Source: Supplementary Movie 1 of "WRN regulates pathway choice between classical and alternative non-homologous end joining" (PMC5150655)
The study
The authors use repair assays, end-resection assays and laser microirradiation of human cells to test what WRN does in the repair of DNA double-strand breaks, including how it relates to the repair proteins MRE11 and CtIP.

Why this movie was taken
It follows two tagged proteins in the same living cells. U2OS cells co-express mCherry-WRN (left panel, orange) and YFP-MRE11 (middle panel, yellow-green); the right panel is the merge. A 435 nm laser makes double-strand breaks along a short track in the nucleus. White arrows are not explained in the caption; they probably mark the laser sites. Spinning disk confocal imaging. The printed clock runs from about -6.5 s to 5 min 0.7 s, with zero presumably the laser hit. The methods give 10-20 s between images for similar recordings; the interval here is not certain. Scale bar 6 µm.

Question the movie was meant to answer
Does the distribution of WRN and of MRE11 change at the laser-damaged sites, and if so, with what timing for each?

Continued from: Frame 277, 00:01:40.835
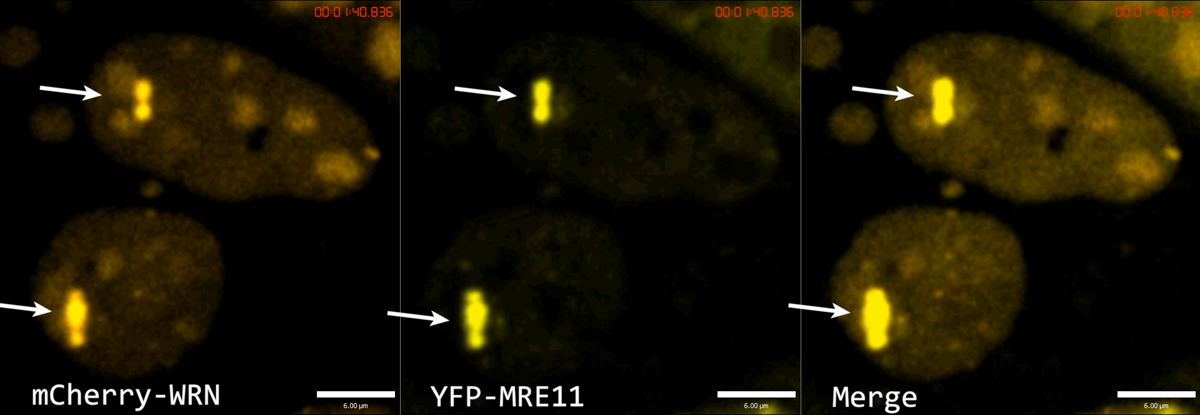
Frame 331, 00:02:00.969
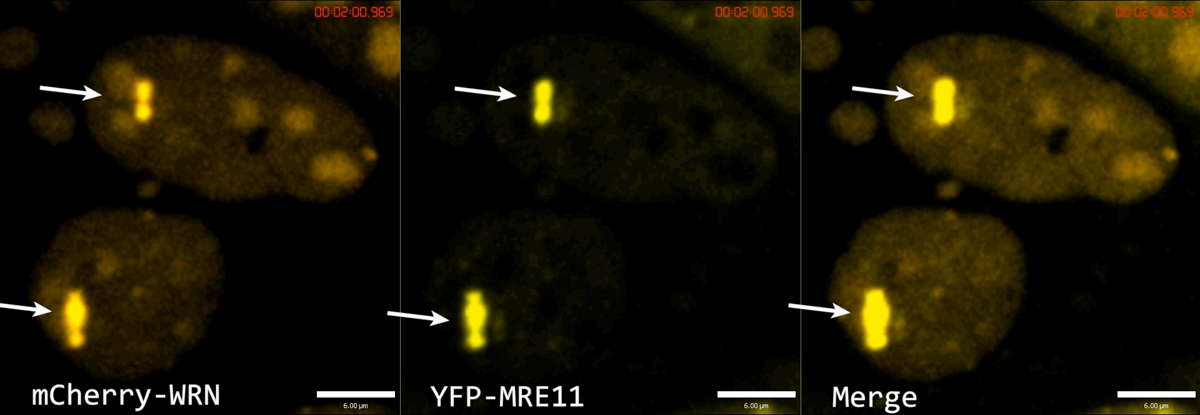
WRN and MRE11 both remain bound and are still accumulating slowly on the damaged chromatin at about two minutes. Over these 20 s MRE11's track signal rises by about 4-8%. WRN's bright area grows by about 5% in both nuclei, and its peak signal rises in the rounder one while barely changing in the elongated one. There is no dimming that would suggest WRN is leaving. WRN therefore shows no sign of handing the site over to MRE11: the two continue to share it, presumably with individual molecules exchanging.

MRE11's nucleolar holes are distinct again, so their blurring at 101 s was at least partly focus or noise. Its nucleoplasm has nevertheless continued to fade overall, as it has in the unirradiated neighbour. WRN's tip focus is slightly dimmer again, which fits focus variation or bleaching. The elongated nucleus's larger nucleoli keep their WRN, and the faint MRE11 patches beside the tracks persist without spreading.

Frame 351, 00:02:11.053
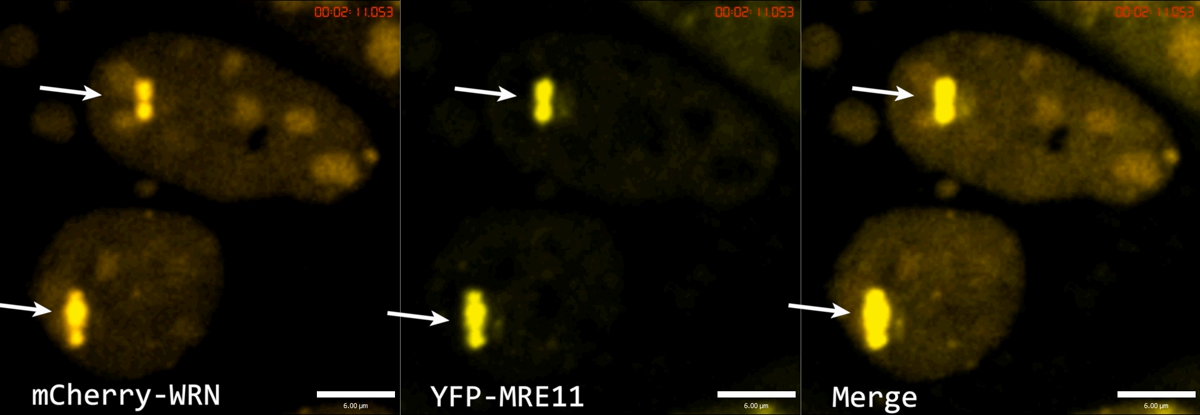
WRN and MRE11 both stay on the damaged chromatin at about 131 s, with only small further gains of about 2-4% over this 10 s step, close to frame-to-frame variation. There is no sign of release of either protein. MRE11's beads in the elongated nucleus are at the display limit, including the waist between them, so changes in their peaks can no longer be read. Growth of the saturated area is modest, which suggests that MRE11's loading is nearing balance.

The beads keep their spacing and their place relative to the neighbouring nucleoli. The broken chromatin has therefore not moved or clustered visibly, although movements below the resolution would be missed. For WRN, the absence of loss over more than two minutes fits binding sites that persist or are continually renewed while repair is unfinished. The MRE11 patch beside the elongated nucleus's track is marginally clearer but no larger, so it still does not support spreading. The elongated nucleus's larger nucleoli remain WRN-rich.

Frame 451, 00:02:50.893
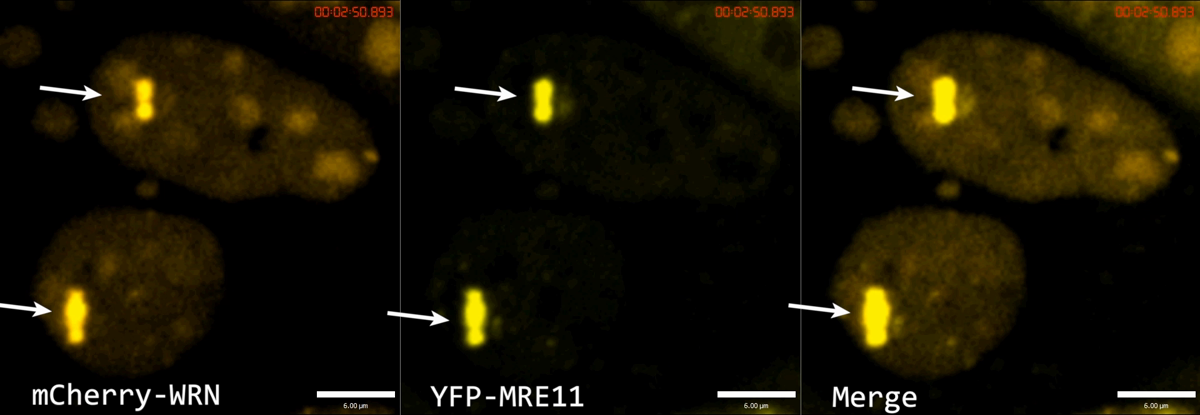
WRN keeps accumulating on the damaged chromatin to about 171 s, while MRE11 comes close to its maximum. Over these 40 s WRN's track signal rises by about 13-16% in both nuclei, and the gap between its beads in the elongated nucleus fills further. I would read this as net binding rather than a change of focus, because it is gradual, occurs in both cells and is not matched by MRE11. MRE11's estimated peak is about 10% higher, but its bright area grows only about 5% in the elongated nucleus and not at all in the rounder one.

MRE11's nucleoplasm is dimmer again and its nucleolar holes are fainter, and an unirradiated neighbour fades as well. The bound YFP must also be bleaching, so steady MRE11 tracks probably mean that molecules are still arriving. A small pocket beside a nucleolus in the rounder nucleus is darker, consistent with a slightly different optical plane. The larger nucleoli of the elongated nucleus stay WRN-rich, and the faint MRE11 patches beside the tracks have not spread.

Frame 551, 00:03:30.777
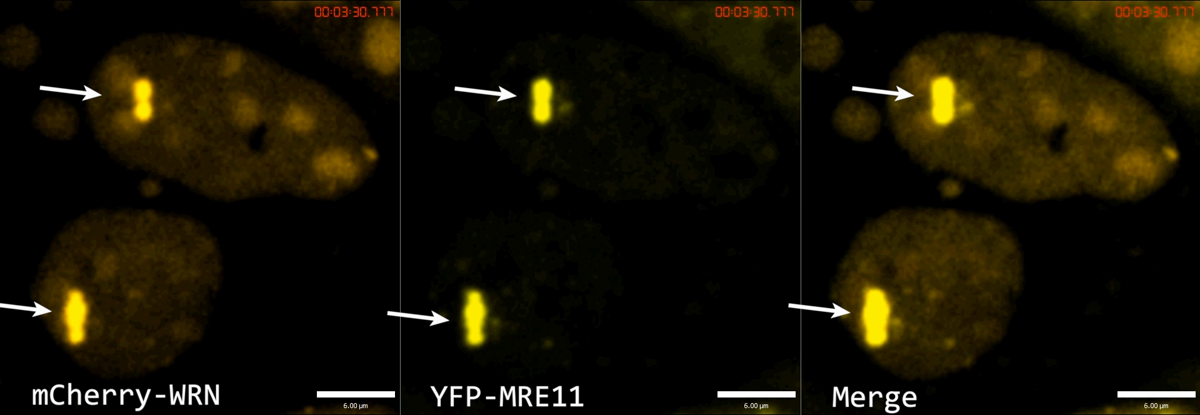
WRN still gains on the damaged chromatin to about 211 s, while MRE11 has levelled off in the elongated nucleus and begun to shrink slightly in the rounder one. WRN's track signal rises by about another 6-10%, and the space between its beads is brighter than at 171 s. In the rounder nucleus the area of bright MRE11 falls by about 5%. Its small pool may be too bleached and depleted to replace bound fluorescent MRE11, or some protein may be leaving; focus change is also possible. WRN rising as MRE11 holds or dips shows that the two are not loading as one fixed complex.

The faint MRE11 patch beside the elongated nucleus's track has changed from a diffuse haze into a narrower streak ending in a small spot, with its shape varying along the way. A simple optical ghost should copy the steady track, so this weakens that reading for the spot. A small MRE11-bound chromatin strand or mobile focus is possible, but the signal is weak and has not extended steadily, so it still does not show spreading.

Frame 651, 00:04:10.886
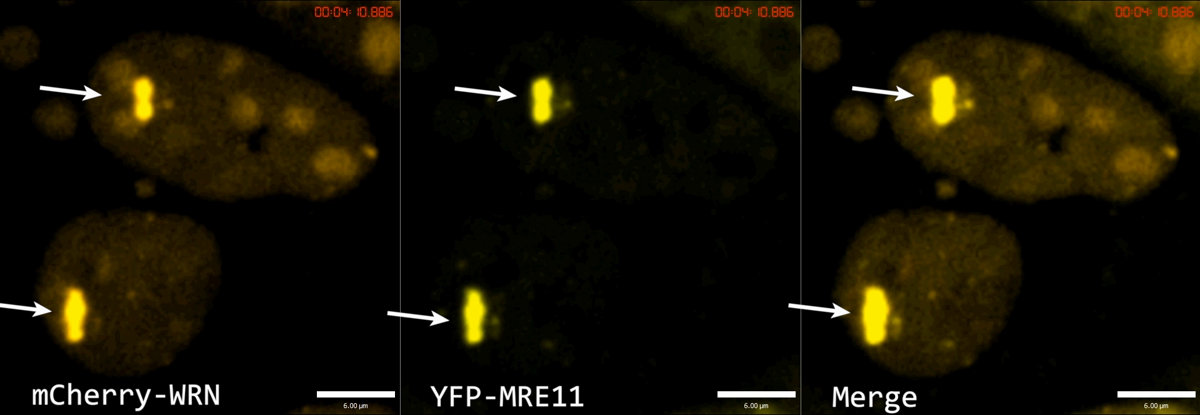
WRN goes on accumulating slowly on the damaged chromatin to about 251 s, by roughly 5-10% over these 40 s, while MRE11 is flat in the elongated nucleus and its bright area shrinks by a few percent in the rounder one. The main tracks keep their length and bead pattern. Neither protein shows wholesale release.

The clearest local change is beside the elongated nucleus's track, where MRE11's faint streak has condensed over these 40 s into a small, distinct focus, just under 2 µm from the track's centre. WRN now shows a spot there too, well above the nucleoplasm, so my earlier doubt about a WRN counterpart no longer holds. Sharpening beside a steady track weakens the optical-ghost reading for this focus, although the two-lobed haze around it still resembles a faint copy of the track. The focus could be damaged chromatin compacting or moving into the optical plane, weak stray-laser damage, or a telomere-associated body. YFP bleed-through is unlikely, since a companion recording without WRN shows no mCherry track at a saturated MRE11 track.

Similar weak MRE11 spots beside the rounder nucleus's track have not grown steadily, so general spreading remains unsupported.

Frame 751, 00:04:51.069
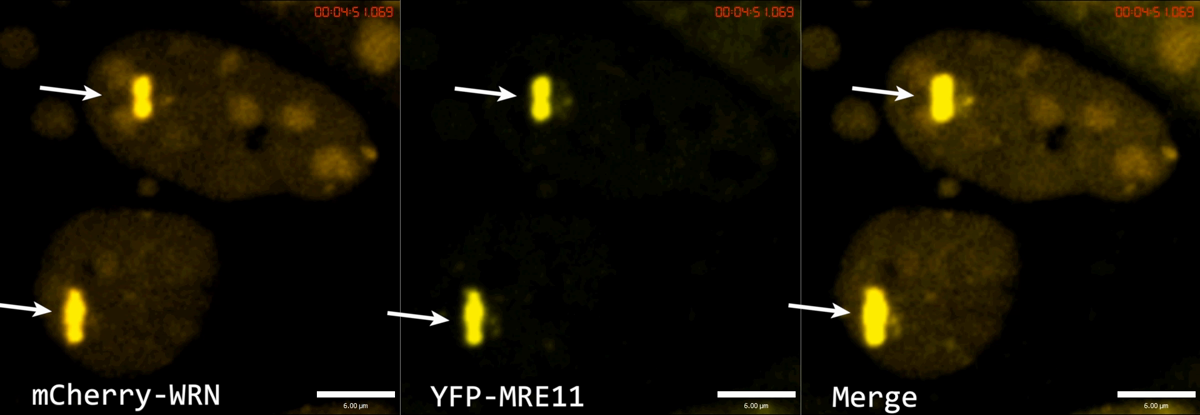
WRN and MRE11 both stay on the damaged chromatin to about 291 s. WRN's track still edges upward, mainly in the elongated nucleus, and MRE11's is essentially level in both, so neither replaces the other within this window. Both tracks keep their length and position. Continued binding probably reflects breaks still under repair, with their binding sites kept or renewed, but the movie cannot show whether resection or end joining is under way.

MRE11's small focus beside the elongated nucleus's track persists through these 40 s. It varies between a compact spot and a short streak pointing at the track, dims slightly at times, and shifts by about half a micrometre, while a WRN spot stays detectable at the same place. A small structure moving in and out of the optical plane fits this better than steady condensation or a simple ghost, and shared, persistent signal favours a real body that binds both proteins. The elongated nucleus's larger nucleoli remain WRN-rich, whereas those of the rounder nucleus are now little brighter than its nucleoplasm.

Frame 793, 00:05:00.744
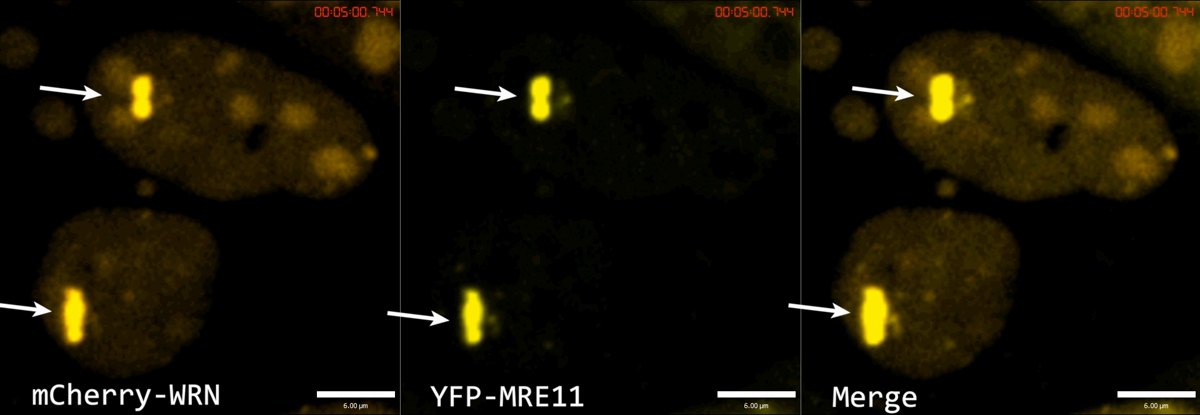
WRN and MRE11 both stay on the damaged chromatin to about 301 s, the last time point, with no change in either track beyond frame-to-frame variation in this final step. The beads keep their places. MRE11's side focus in the elongated nucleus is again a bright, short streak, still accompanied by WRN.

Across the movie, WRN gathers by the first post-laser image and rises fast to about 20-30 s. It then keeps climbing slowly, its estimated track signal growing by roughly 60-85% between 71 and 301 s. MRE11 is faint at zero and clear by 11 s. It builds strongly to about 100-120 s and levels off by about 150-170 s, with its bright area falling about 10% afterward in the rounder nucleus. WRN is therefore not waiting for MRE11 to reach its full level, although bleached YFP leaves their first arrival order unproven. Their lasting overlap probably reflects binding to the same unrepaired chromatin, and cannot show direct interaction or resection. The elongated nucleus's larger nucleoli stay WRN-rich, while those of the rounder nucleus have faded by a third to more than a half since zero, so partial release there is possible.

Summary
WRN, a RecQ helicase-exonuclease, and MRE11, the end-resection nuclease, are mobile nuclear proteins that cut chromatin captures. Before the laser (-6.5 s), WRN is diffuse and enriched in nucleoli, from which MRE11 is excluded. By the zero-stamped image WRN marks the damage clearly in both nuclei and MRE11 only faintly; by 11 s both proteins form clear tracks.

They then follow different courses. WRN rises fast to about 20-30 s and keeps accumulating slowly, reaching by estimate only 55-60% of its 301 s level at 71 s. MRE11 lags at first, builds strongly to about 100-120 s and levels off by about 150-170 s, with its bright area falling about 10% afterward in the rounder nucleus. Neither is lost by 301 s. In other work WRN reaches laser breaks without PARP1 or Ku80 (PMC7947261) and can plateau by 30 s (PMC3927811), so the long climb here may depend on cell, dose or expression. The movie shows neither the binding mechanism nor resection.

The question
Yes: WRN and MRE11 both redistribute to the laser-damaged sites. Neither has a track at -6.5 s; at zero WRN's is clear and MRE11's faint. WRN is ahead as a share of its final level at 11 and 31 s, and MRE11 has overtaken it by 71 s. MRE11 levels off while WRN still climbs, so they do not load as one fixed unit. A companion recording shows MRE11 gathering in WRN-deficient cells, so MRE11 does not need WRN to arrive. The movie answers clearly for recruitment and persistence, and fairly well for relative pace. Bleached YFP, roughly 10 s sampling, display limits (peak levels are estimated from track flanks) and only two nuclei leave the true arrival order uncertain. Overlap does not show that either protein binds, recruits or restrains the other.

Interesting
1. WRN's nucleolar signal falls by a third to more than a half in the rounder nucleus from zero to 301 s, while distant nucleoli of the elongated nucleus lose about 30%, no more than an unirradiated neighbour. It could be partial release toward damage, as after oxidative stress in other cells (PMC6624289), or focus drift. Low confidence; test with z-stacks, unirradiated controls and photoactivated nucleolar WRN.

2. MRE11 outside the tracks falls by about 75% (elongated) and nearly 90% (rounder) from zero to 301 s, against about 65% in an unirradiated neighbour. Most of this is imaging bleach, and capture probably adds to it, already visible by 31-71 s in the rounder nucleus. Since bound YFP should bleach too, steady tracks imply continued arrival of unbleached MRE11. Moderate confidence in both; test with bleach-corrected total nuclear intensity and FRAP of the tracks.

3. A faint MRE11 patch appears beside both tracks from about 30 s at nearly the same offset, a little under 2 µm, and in the elongated nucleus it sharpens into a persistent focus that also holds WRN. The shared offset suggests a ghost or stray-laser damage, while the changing focus suggests a real body. Low confidence; test with a rotated laser line, z-stacks, and γH2AX, PML and telomere labelling.

